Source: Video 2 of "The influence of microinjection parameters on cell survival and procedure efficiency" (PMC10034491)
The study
The authors inject cultured adherent mouse embryonic fibroblasts (MEF 3T3) through fine glass needles, and test how needle tip diameter and injection mode (manual or semi-automatic) affect membrane penetration, delivery of the injected material and cell survival.

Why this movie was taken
It illustrates the survival test, in which injected cells are watched for hours afterwards. The injected material is 70 kDa dextran labelled with rhodamine B (red in the overlay), at 2.5 mg/ml in PBS; the grey image appears to be transmitted light with DIC contrast. Live widefield imaging, 40x objective (0.55 NA), at 37 °C and 5% CO2. Single panel, 13 frames. The printed clock (h:min:s) runs from 00:15:00 to 01:15:00, so frames are about 5 min apart if evenly spaced; the movie starts 15 min after injection. Scale bar 20 µm. The needle type, injection mode and compartment injected are not stated for this cell.

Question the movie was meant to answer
What happens to the shape and attachment of an injected cell, and to the dextran signal, over the hour that is filmed?

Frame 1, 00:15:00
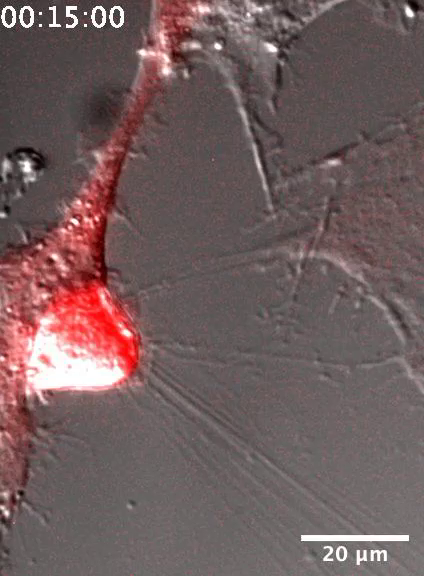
Adherent mouse fibroblasts normally stay flat because integrin adhesions anchor contractile actin bundles to the substrate; pulling against those anchors holds the cell spread. Microinjection pierces the plasma membrane and adds volume. A surviving cell must reseal, typically by calcium-triggered repair that closes wounds in under 30 seconds [PMC4814109], so that step is over before filming starts. The 70 kDa dextran tests the result: it is too large to cross an intact membrane, gap junctions or, largely, nuclear pores, so retained signal implies a sealed cell and sudden loss would suggest rupture.

At 15 min the dextran-rich body is poorly spread. It is compact, only about 20 µm across, with a steep, smooth edge, and long straight fibres fan out from it across bare substrate. These look like retraction fibres, membrane tethers left at old adhesions, so the cell has probably pulled in from a wider footprint, though that happened before filming. The body holds dextran, but how much of its original load remains is unknown, and a thick cell looks brighter in widefield. The elongated, granular part pressed against it carries weaker dextran and remains spread; it may be a second loaded cell or the flatter part of the same cell. The flat neighbour across the gap, joined to this cell by thin strands, also carries a faint dextran signal, about twice the bare-substrate level, so it was probably loaded slightly too. Whether the compact body respreads, holds or detaches is still open.

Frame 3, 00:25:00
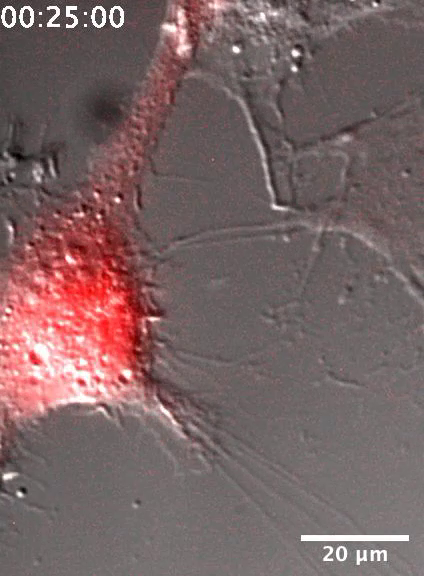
The compact body is respreading, so this cell has kept a working cytoskeleton. Within the first five minutes its smooth, steep edge gives way to small ruffles and spikes. By 25 min the body is flatter and granular, and a thin lamella extends roughly 15-18 µm from its lower corner along the old retraction fibres. Those fibres probably serve as anchored tracks: contraction eases, Rac- and Arp2/3-driven actin pushes the membrane out, and new integrin adhesions hold it. None of these molecules is labelled here.

The sharp boundary with the weaker, elongated part has dissolved into one graded dextran signal, and the process above has broadened. This favours one cell whose thick body stood over its flatter parts, though overlapping cells remain possible.

The dextran-positive area in view grows by about a fifth, while the brightest signal that can still be compared falls only about 10%, with no plume outside. The white glare that fades from the body is mostly edge contrast on top of saturated dextran signal, so its disappearance reports flattening and not lost dextran. Spreading of the load explains this better than rupture, but a slow leak cannot be excluded.

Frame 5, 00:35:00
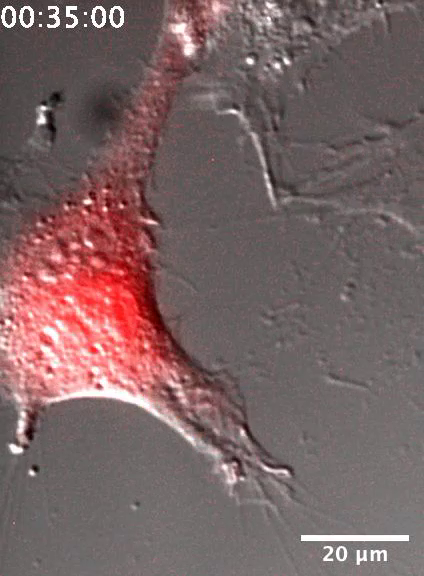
The injected cell has moved from respreading on to pulling itself into a polarised, tensioned shape, so its motility and adhesion machinery still work 35 min after injection. The small lamella along the old retraction fibres becomes a broad protrusion, advancing about 15 µm in 10 min. At 30 min two stiff-looking ribs bracket a thin sheet with little dextran; by 35 min granular cytoplasm and dextran have entered its base. Actin probably builds the sheet first, and cytoplasm follows once adhesions hold it.

The flanking edges lose most of their spikes and become smooth, concave arcs, as expected when contractile actin cables pull between anchored corners. The opposite lower corner meanwhile shrinks to a narrow stub trailing retraction fibres, so the gain is directional.

Dextran stays continuous from body to upper process, which supports the one-cell reading, and the brightest zone persists, arguing against a major leak. The faintly dextran-positive neighbour withdraws its margin, and the strand linking it to this cell thins until it is barely visible. Its dextran signal falls to near background where its flat body had been, which withdrawal explains without any leak. Edge retraction here is therefore not unique to the brightly loaded cell.

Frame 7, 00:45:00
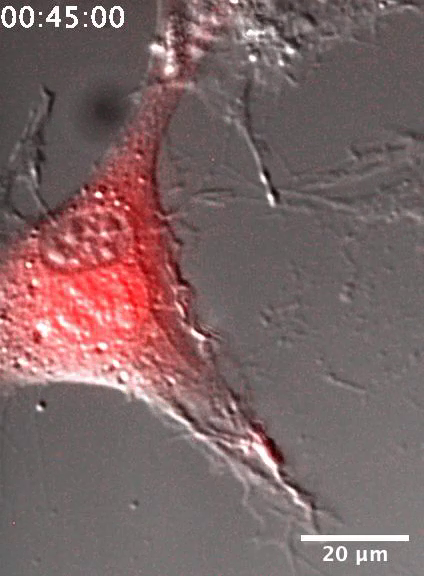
The injected cell is still remodelling and keeping its shape under tension. The shrinking lower stub lets go within five minutes, leaving only fibres on the substrate, and the lower edge tightens into a smooth arc. Released adhesions probably transfer load to the remaining anchors. The opposite corner gains several more micrometres but narrows into a ribbed, branched tip.

Protrusion also restarts on the flank facing the bare substrate: a small ruffle erupts there at 40 min, and by 45 min a thin, ruffled, dextran-containing margin runs along what had been a tight concave edge. This is probably new Arp2/3-driven actin assembly, so polarity is not yet fixed.

An oval, dextran-poor nucleus is clear from 40 min, as flattening or a focus shift would allow. It is dimmer than the cytoplasm around it, which fits an intact envelope keeping out cytoplasmic dextran; the signal still seen there probably comes from cytoplasm above and below. The brightest zone beside it has a rounded border and nuclear size; it could be thick cytoplasm or a second, dextran-filled nucleus, so the route of delivery and the one-cell reading remain unproven. Strong signal persists, arguing against rupture.

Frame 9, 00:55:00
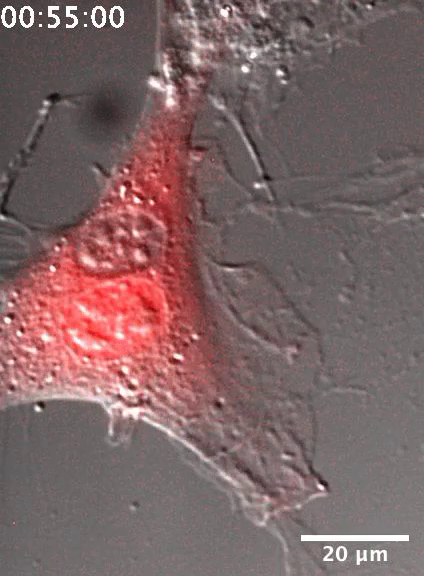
The injected cell now makes its largest protrusion, turning the bare-substrate flank from a concave edge into a broad lamella. The ruffled margin is a thin sheet between stiff spikes by 50 min; by 55 min it forms a folded fan, advanced about 20 µm, with its base already filling with granular cytoplasm. This speed suits branched-actin assembly, with new adhesions probably holding the sheet. Its weak dextran signal mainly reflects thinness. The lower corner broadens into a blunt, ruffled end with fibres beyond it, and both nuclear outlines shift several micrometres toward the new front, as in whole-cell repolarisation.

The upper process meanwhile shortens: its far stretch, beside the granular neighbour, loses much of its dextran while its base widens and brightens. The cell is probably drawing this cytoplasm back into the body, which could help supply the new front.

The brightest zone now has a sharp oval border and internal texture, so it is probably a dextran-filled second nucleus. Dextran of 70 kDa scarcely crosses pores, whose limit for inert molecules is about 5 nm [PMC3814595], so that nucleus was probably injected directly and has retained its load, while its partner largely excludes dextran. Shared movement favours a binucleate cell, though two overlapping cells remain possible.

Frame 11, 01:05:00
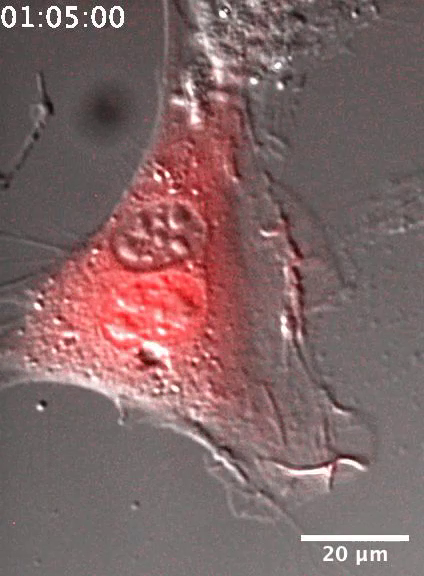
The injected cell turns repolarisation into whole-cell movement. By 60 min one straight-edged lamella joins the upper process to the lower corner, advancing about 20 µm along the upper flank in five minutes until its upper corner meets the thin strands left by the neighbour. By 65 min tall ruffles line much of this front, with thin membrane still spread beyond parts of them. Some of the sheet has probably failed to adhere and folded upward while actin assembly continues elsewhere.

The opposite side retracts, leaving straight fibres on the substrate, and both nuclei move about 7 µm toward the lamella. Front adhesions are therefore probably bearing traction while rear adhesions release.

The two nuclei keep their spacing and their opposite dextran contents, which strengthens the binucleate reading, and the dextran-poor one does not brighten, so no nuclear leakage shows. Dextran remains strong in the body and faint in the thin lamella. A refractile, folded patch appears beside the loaded nucleus at 60 min and condenses into a compact bulge by 65 min; it may be a dorsal ruffle closing or a vacuole, perhaps from macropinocytosis, and does not by itself indicate damage.

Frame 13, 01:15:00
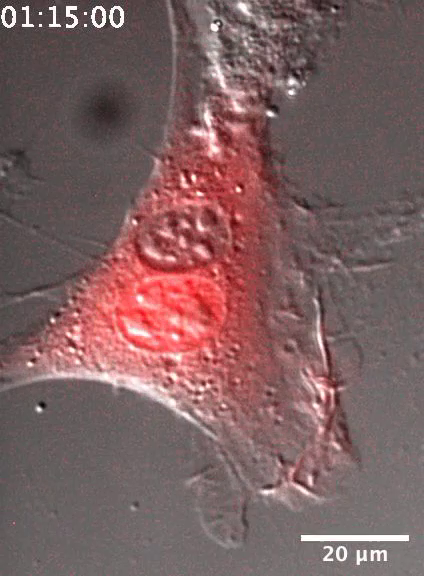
The injected cell keeps migrating toward the bare substrate but now sustains its front selectively. The upper lamella withdraws by 70 min to a tight concave edge, stranding a triangular flap on a narrow neck that is gone at 75 min; its adhesions probably could not resist contraction. The lower front stays active: a rounded lamella spreads, then folds into crossed ruffles, and a thin tongue extends from the underside. Granules and dextran push into the lamella's base, both nuclei advance about 4-5 µm, and the rear tapers into a tail, consistent with traction ahead and strain on rear anchors.

The bulge beside the loaded nucleus is gone by 70 min, favouring a transient ruffle or vacuole over damage. Both nuclear outlines remain sharp, with opposite dextran contents.

Over the hour, this cell respread, stayed attached and migrated while retaining dextran. That supports membrane resealing and short-term survival, though not later viability; a slow leak remains possible.

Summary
Adherent fibroblasts stay spread by balancing actin-driven protrusion against contraction through substrate adhesions. An injected cell must also reseal its membrane, usually within seconds, so before this movie starts.

At 15 min the dextran-rich body was compact, with probable retraction fibres fanning out from it. By 25 min it had flattened, and a lamella extended along those fibres. By 35 min this had become a broad protrusion between tense, concave edges. The opposite lower stub then detached (40 min), and ruffling restarted on the bare-substrate flank (40-45 min). That flank became a fan-shaped lamella by 55 min and a broad front by 60-65 min, while the far part of the upper process lost its dextran and probably drew back into the body. The rear retracted and both nuclei moved forward. By 75 min the upper front had withdrawn, while the lower front still ruffled and extended a tongue.

Dextran stayed in the cytoplasm and in one of two nuclei. Branched-actin assembly, adhesion turnover and actomyosin tension probably drove these changes, but none was labelled.

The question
The injected cell changed from a compact body (15 min) to a spread, tapered shape (35-45 min) and then a broad-fronted migrating shape (65-75 min). It remained attached throughout, although individual edges and processes released.

Dextran dimmed only modestly in the body as the cell flattened and spread its load; the bright glare at 15 min was partly edge contrast and saturation. From 50 to 75 min the cytoplasmic signal held nearly steady, the loaded nucleus stayed brighter than the cytoplasm, and the other nucleus stayed dimmer. The signal was weak in thin lamellae, with no visible plume or sudden loss.

The movie answers shape and attachment clearly, and dextran retention only partly: widefield brightness depends on thickness, the brightest dextran is saturated in this overlay, and parts of the cell leave the field. One cell cannot give a survival rate.

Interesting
1. Two adjacent nuclei differ sharply in dextran from 50 to 75 min, and the dextran-poor one does not fill. One was probably injected directly and its envelope stayed sealed to 70 kDa dextran. I am fairly confident of the difference, less so of the route. Targeted nuclear and cytoplasmic injections, imaged confocally, would test it.

2. The sharp boundary between the bright body and its weaker, elongated part disappeared by 25 min, and both nuclei later moved together. This could be a binucleate cell flattening, two cells fusing, or two cells overlapping. A binucleate cell is favoured by the end, but its origin is unknown. A flat neighbour joined by thin strands also carried faint dextran at 15-25 min; a slight separate injection or passage through a strand could explain it. Membrane labelling and imaging before injection would separate these.

3. The first lamella followed old retraction fibres, but the later, larger front crossed mostly bare substrate, its upper corner meeting strands left by the neighbour. Residual adhesions may guide early recovery before polarity resets; dividing cells keep some adhesions that guide respreading, whereas in interphase cells rounded by detachment they slip [PMC10165398]. This is speculative, since one cell shows it without a control. Paxillin and F-actin reporters in injected, sham-punctured and untouched cells, with fibres ablated by laser, would test it.

